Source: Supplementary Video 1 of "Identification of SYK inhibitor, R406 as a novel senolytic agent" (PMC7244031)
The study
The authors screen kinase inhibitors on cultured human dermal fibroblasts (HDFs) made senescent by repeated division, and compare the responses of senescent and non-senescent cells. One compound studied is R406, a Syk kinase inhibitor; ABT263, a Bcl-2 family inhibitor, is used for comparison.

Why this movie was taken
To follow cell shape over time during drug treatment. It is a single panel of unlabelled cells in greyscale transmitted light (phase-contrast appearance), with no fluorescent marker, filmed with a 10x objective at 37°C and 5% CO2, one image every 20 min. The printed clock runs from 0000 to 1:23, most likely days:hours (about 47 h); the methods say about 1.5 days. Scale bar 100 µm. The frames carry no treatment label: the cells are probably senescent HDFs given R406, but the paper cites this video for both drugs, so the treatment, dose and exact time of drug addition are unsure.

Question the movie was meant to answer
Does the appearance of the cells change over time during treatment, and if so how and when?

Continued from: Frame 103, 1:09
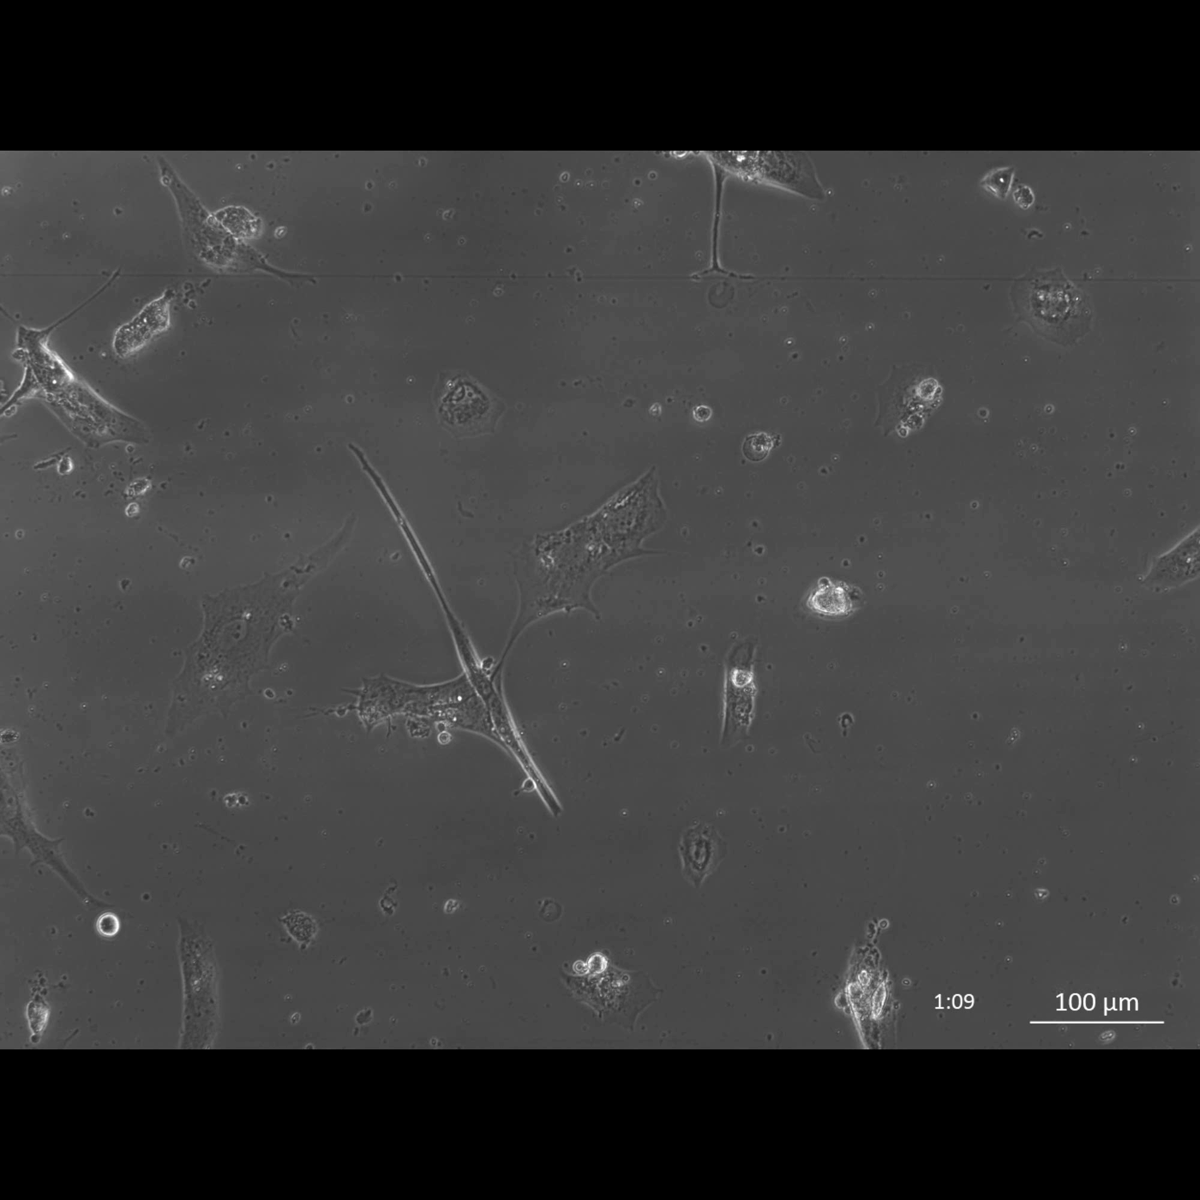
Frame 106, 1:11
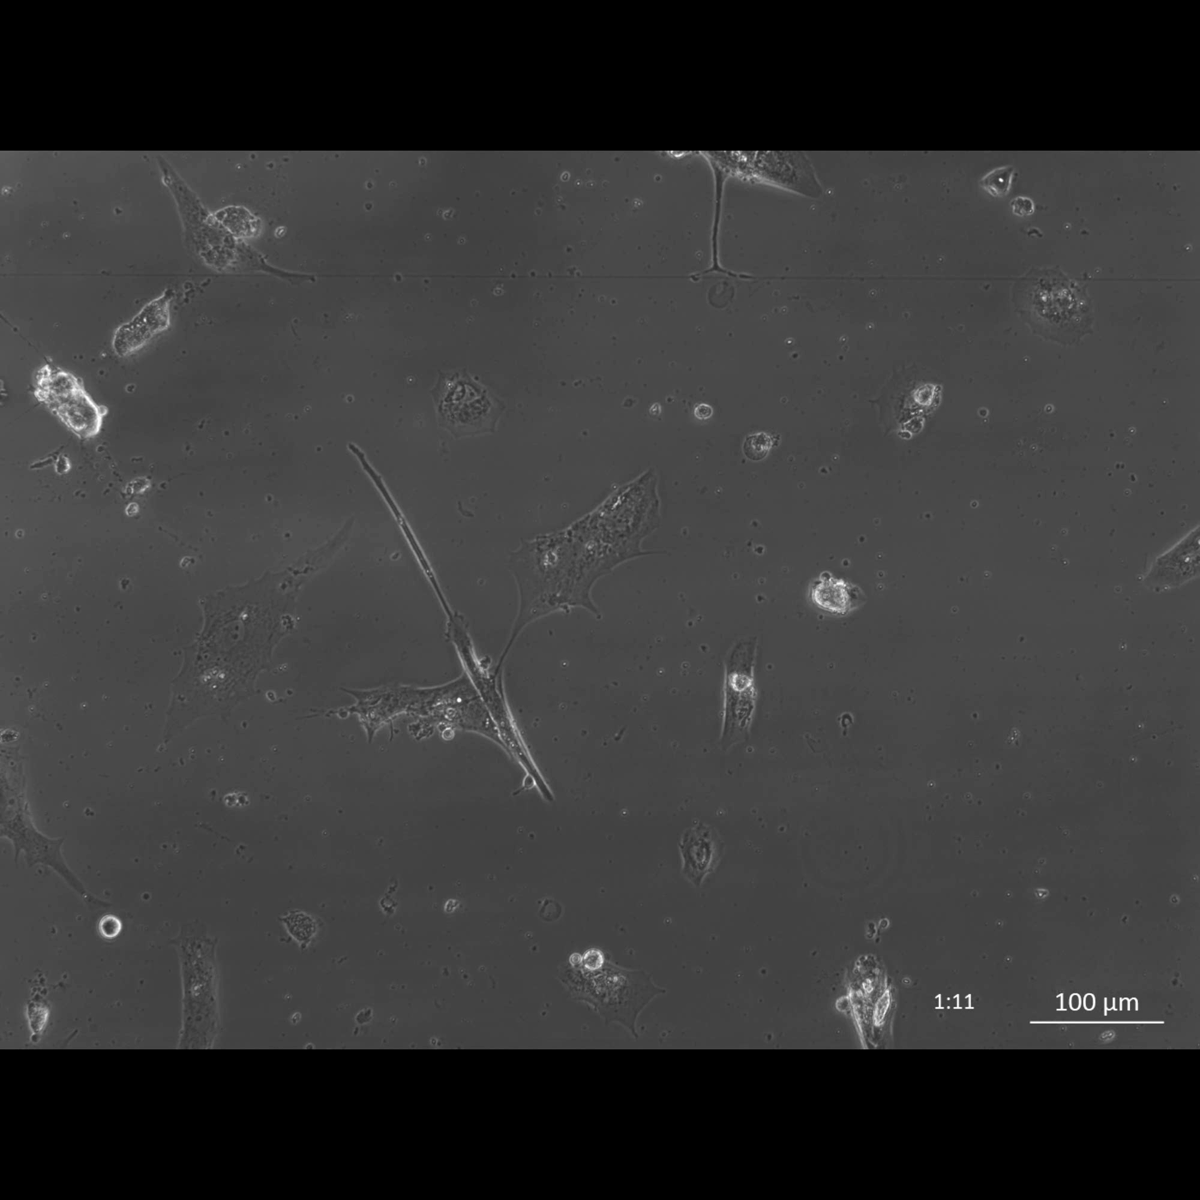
Two overlapping fibroblasts in the upper-left group collapse in turn, suggesting that adhesions fail end by end rather than all at once. The thicker upper cell by the field edge first loses its side processes within about 20 minutes, bunching into a refractile, blebbed mass. Its long upper process then gives way, leaving a faint thread, probably a retraction fibre. The flat cell beneath holds its thin sheet until the last 20 minutes, when it too pulls in, leaving a bright, blebbed oval. Once the first anchors failed, actomyosin probably loaded the remaining contacts more heavily, but earlier recoveries mean this is not evidence of death.

The slender cell's lower tip creeps back roughly another 10 µm, and a thick shoulder reappears on its arm above the junction, consistent with cytoplasm again moving toward the gripping end. The bottom-centre cell stays attached as one of its large blebs shrinks, suggesting a working cortex. The lower-right group shortens further, leaving beads behind. The large flat cell left of the chain barely changes, so contraction remains cell-specific.

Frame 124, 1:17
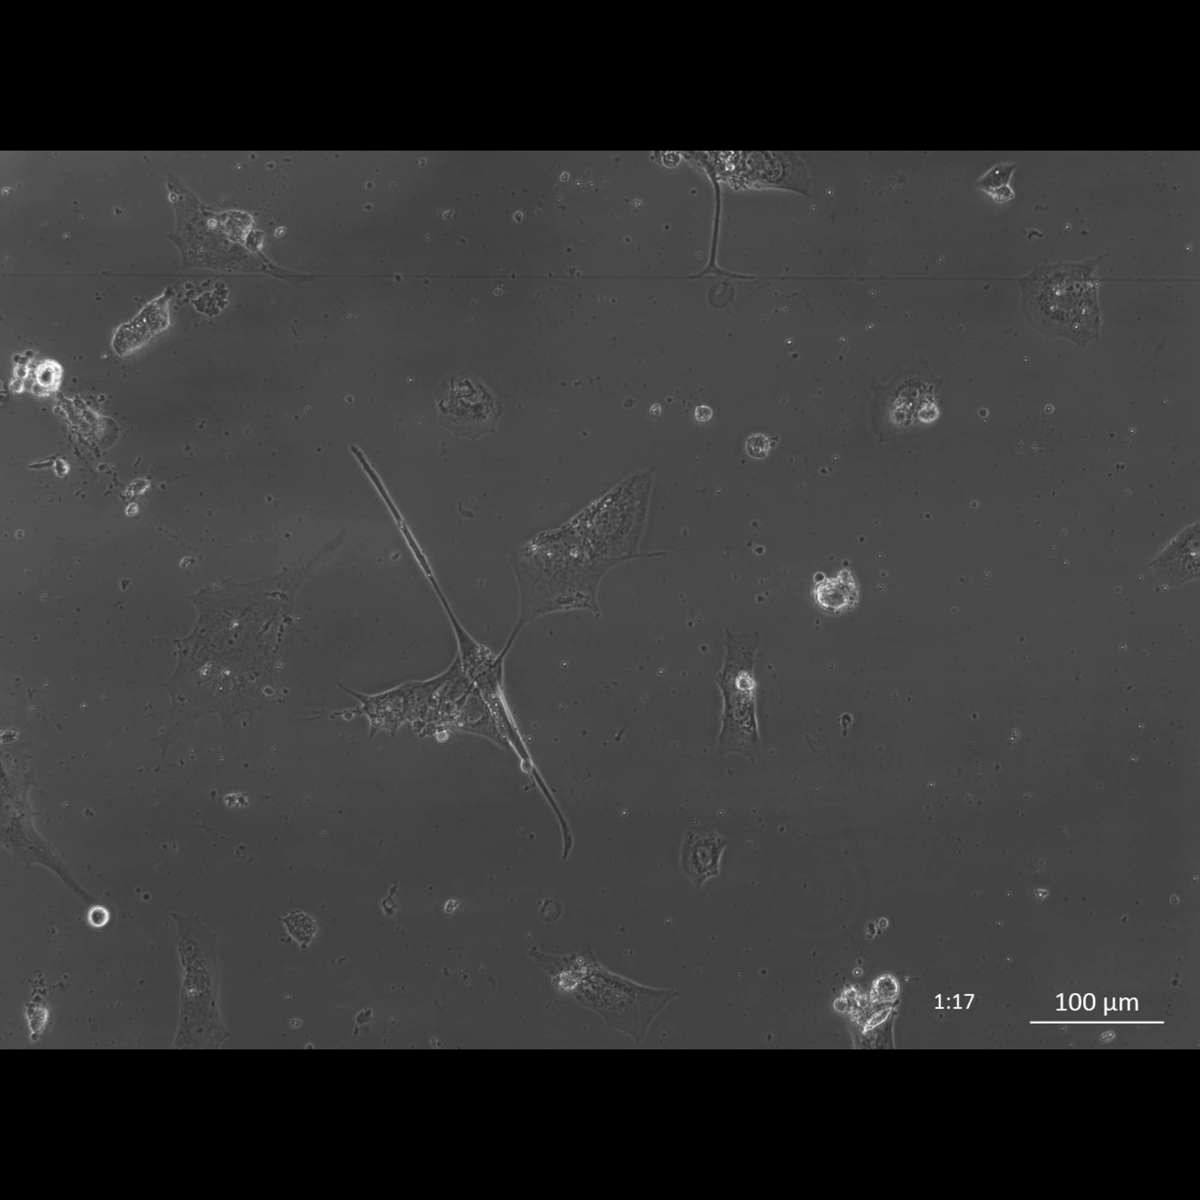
The bright oval by the field edge comes apart, and one part gives the strongest sign yet that a collapse ends in death. By 1:12 it resolves into a refractile, blebbed cluster and a separate bright lobe, probably the two cells that overlapped there. That pair holds for hours, then the lobe dims abruptly, within 20 minutes between 1:16 and 1:17, to a granular patch, probably because its membrane fails and contents leak, though thin re-spreading remains possible. In the lower-right group, one body rounds into a smooth sphere by about 1:12 beside blebbed and lens-shaped neighbours.

Others rebuild their grip. The bottom-centre cell resorbs its large blebs and lengthens into a polygonal sheet, so its cortex was intact. The re-spread central cell and the flat upper-right cell also broaden.

The slender cell's lower end draws back another 20 µm until about 1:12, then reverses, regrowing about 60 µm as a thin process, mostly by 1:14, while the shoulder sinks back into the junction. My reading of cytoplasm shifting steadily toward the upper end therefore does not hold.

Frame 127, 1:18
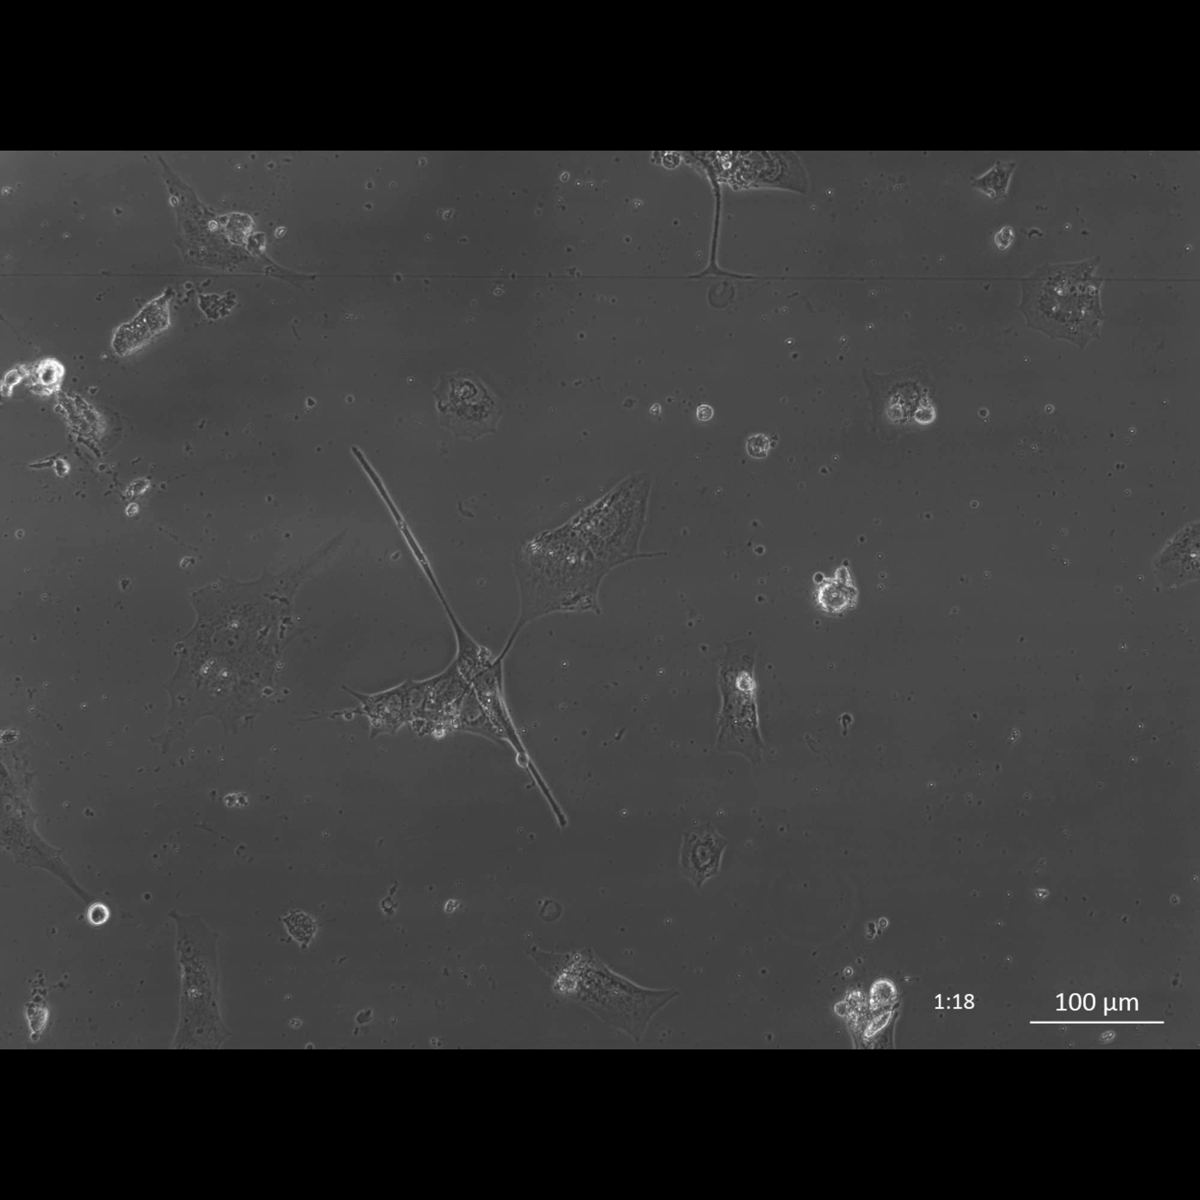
The slender cell in the central chain again loses ground at its lower end, so its regrowth was not stably anchored. The curved tip straightens and withdraws about 25 µm over the hour while the upper tip hardly moves. Straightening suggests tension along the process, with lower adhesions yielding first.

Local protrusion continues elsewhere. The topmost cell of the upper-left group lengthens its pointed upper end, and the blebbed cell at the upper right spreads a clearer thin skirt beneath its remaining rounded bodies. In the small cell near the top right, a refractile body appears to separate within the last 20 minutes, leaving a dim, angular remnant attached. This may be a shed bleb or fragment, or loose debris leaving; it does not establish death.

The field-edge cluster rearranges its blebs into a looped lobe, while the granular patch stays dim and does not re-spread. That supports my membrane-failure reading without proving it. The lower-right cell remains rounded.

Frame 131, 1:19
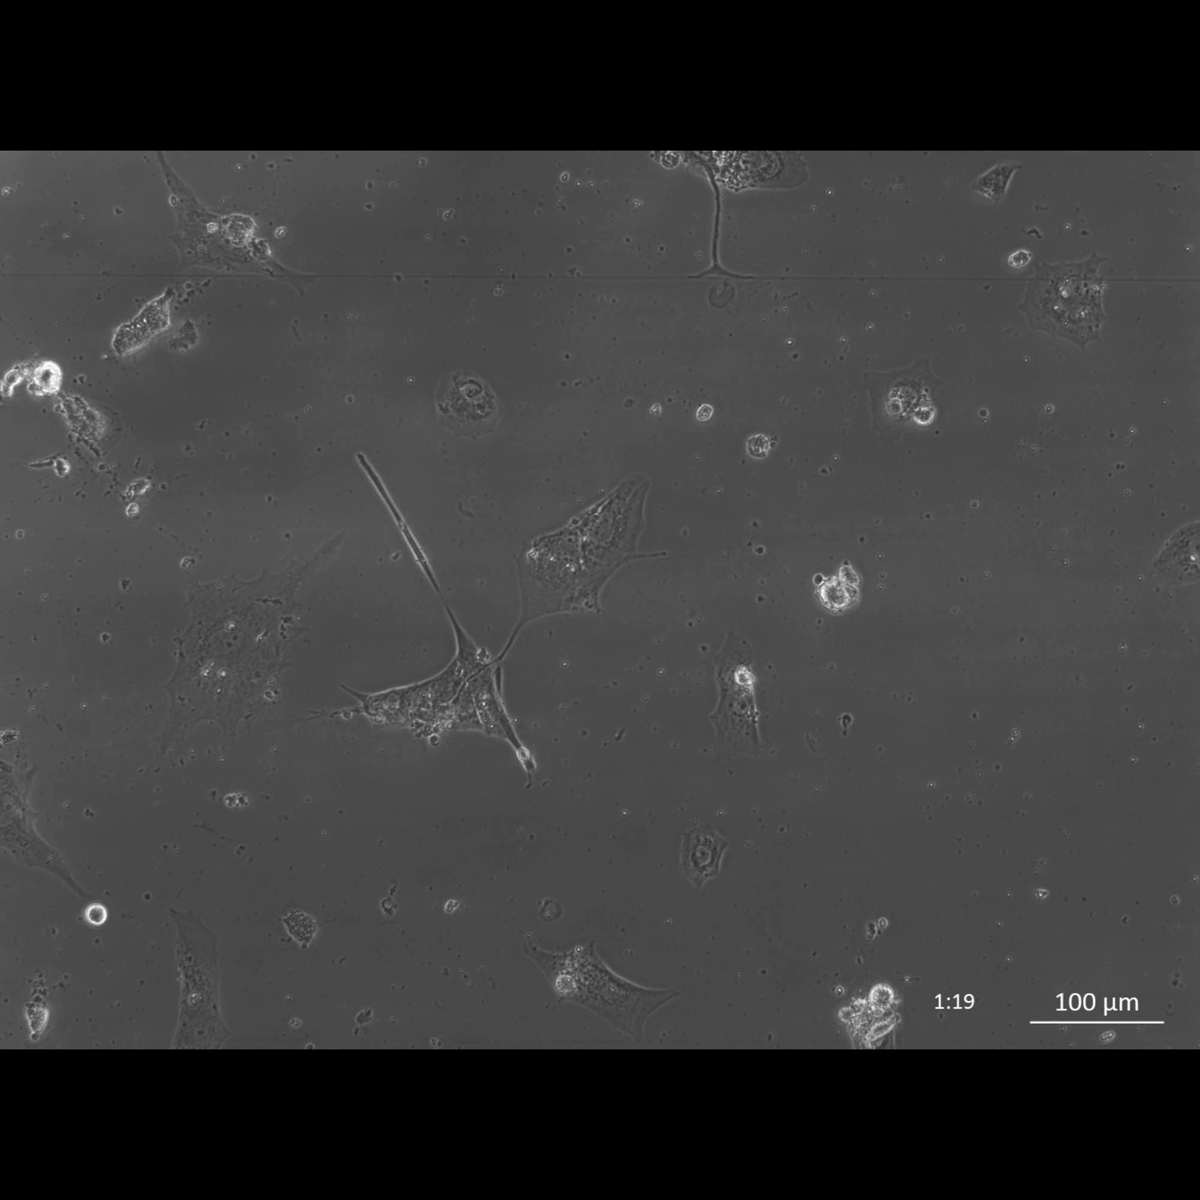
The slender cell in the central chain is losing its lower process faster than in the previous hour. The tip withdraws about 40 µm, so nearly all of its recent 60 µm regrowth is now undone. A bead that sat partway along the process hardly moves while the tip draws back close to it, leaving a short, blunt, knobbly stump. Membrane and cytoplasm are probably bunching there as distal adhesions peel off in turn under actomyosin tension. At the other end the upper tip gives way by only about 5 µm, late, but the neck of that arm thins steadily just above the junction, as if stretched between two holds.

In the upper-left group, a granular flake beside the oblong cell briefly becomes a bright, narrow rod, then lies flat again about 30 µm away. It probably tipped on edge and resettled, as a loose fragment would, rather than rounding and re-spreading.

The refractile body near the top right also drifts farther from its remnant, confirming separation but not its origin. The lower-right group's blebs rearrange without spreading, and most broad cells hold.

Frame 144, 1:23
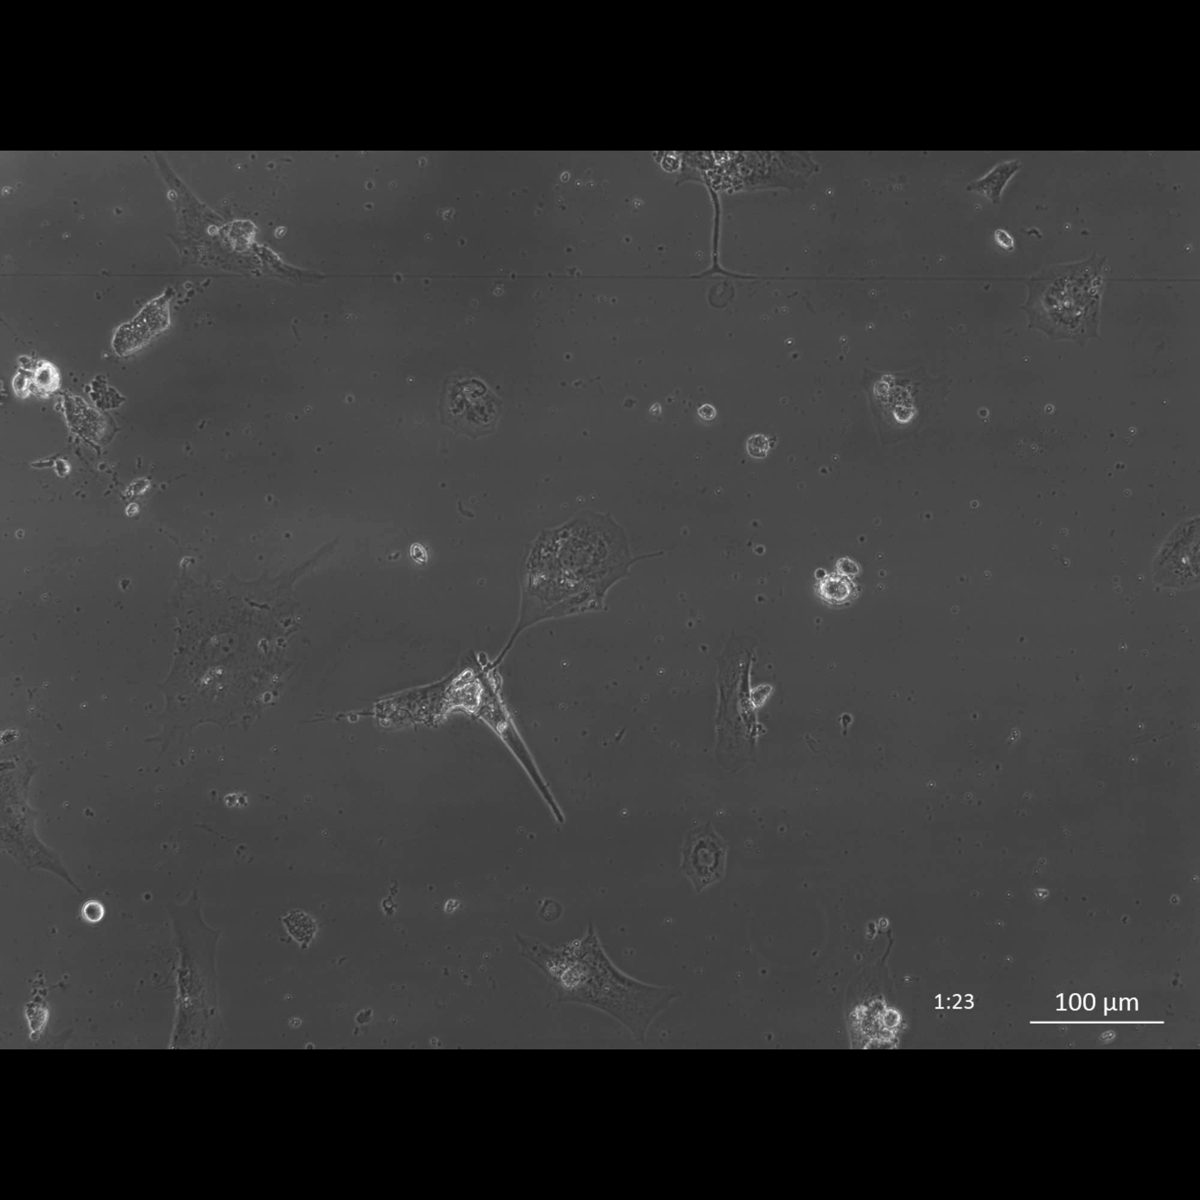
The slender cell in the central chain loses its upper arm and regrows its lower one, so the upper end I treated as the firmer grip is the one cut off. By 1:20 the arm has snapped within 20 minutes at its thinned neck, probably under actomyosin tension. The severed piece does not rejoin: its outer end draws in steadily over about three hours, halving its length to under 50 µm, then it rounds into a small refractile body within one 20-minute interval. Contraction apparently continues without the cell body. Meanwhile the lower process regrows as a thin extension, ending near 1:22 about 50 µm beyond its last position, then withdraws by about 10 µm. The adjoining lower-left body condenses soon after the break, possibly because tension was released.

The refractile body carried by the central cell slides to that cell's edge and protrudes there, while the sheet beneath stays thin and flat. The cell above the junction pulls in its pointed top and becomes rounder. The drifting granular flake settles against the dim patch, supporting loose debris.

After nearly 48 hours, shape change remains asynchronous and often reversible. Many cells are still spread, but the field is sparser and quieter than at the start, and several bodies look dead.

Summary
Fibroblasts keep their shape by balancing integrin adhesion and actin protrusion against actomyosin contraction. Here that balance is disturbed early and stays unstable for about 47 h. At clock 0000 most cells are broad or elongated and attached. During clock 00–02 many retract, leaving threads and stranded pieces, and refractile, rounded area about doubles by 03; some cells re-spread by 06. From 07 the cells diverge, rounding and flattening asynchronously, often with collapse faster than repair. Cell-covered area falls by about 30% by 14 and 45% by the end, and frame-to-frame movement of what remains drops by more than half. Contraction also pulls neighbours together: two cells near the centre become one ball by about 08:40, and one partner re-spreads between about 21 and 1:000. The bottom-centre cell rounds and re-spreads repeatedly, and is broad at 1:23. The slender cell loses its upper arm by 1:20. Some cells fail: one small body blebs at 13 and balloons at 19, and a bright lobe dims between 1:16 and 1:17, probably from membrane failure. Shifting adhesion or kinase signalling could explain the pattern, but no molecule is measured.

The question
Yes, appearance changes strongly over time. Widespread early retraction (clock 00–02) is followed by partial recovery (to 06), then staggered rounding, blebbing and re-spreading, with progressive loss of spread area. Compare 0000, with extensive flat sheets, with 14, which is sparse with several round bodies; then the central cells at 14, 1:000 and 1:09 for recovery, and the upper-left group at 1:09 and 1:23 for failure. The movie answers the shape question clearly for this field. The study's two other videos are also unlabelled but differ: in one, covered area ends about 10% higher; in the other it falls about 15–20% with refractile clusters building up. Neither slows as much as this one, so the decline here is not simply what filming does to these cells. Which video is the control is not stated, so the changes still cannot be assigned to R406, ABT263, handling or senescence. Without a viability marker, deaths cannot be counted.

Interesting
1. Contracting neighbours end up sharing one body. This happens near the top (clock 01–03), at the centre (04–09) and at the right (17–20), each time from two cells followed separately beforehand. At the centre one partner re-spreads about twelve hours later; a refractile body stays on it and slides to its edge after 1:20. Reeling in by shared threads, overlap, fusion or a cell-in-cell state are possible; entosis makes such structures in cancers (PMC10190626). Confidence is high that two cells meet, low on what follows. Test by mixing two membrane-labelled populations with a permeability dye.

2. Some attached bodies look frozen. The oblong upper-left cell from 1:09 and the small granular lower-left disc from about 1:12 keep nearly the same outline and texture to 1:23, while spread neighbours change every hour. The oblong cell dimmed as it came loose near 1:07–1:08. They may be dead without detaching, so visible collapse would undercount death; quiescent cells or fragments are alternatives. Confidence is high for the stasis, moderate to low for death. Test with permeability, mitochondrial-potential and nuclear dyes.

3. The arm severed by 1:20 halves its length over about three hours, then rounds up within 20 minutes, so contraction apparently continues without the cell body. Confidence is moderate; passive recoil or degradation could contribute. Test by laser-cutting processes in actin- and nucleus-labelled cells, with and without myosin inhibition.

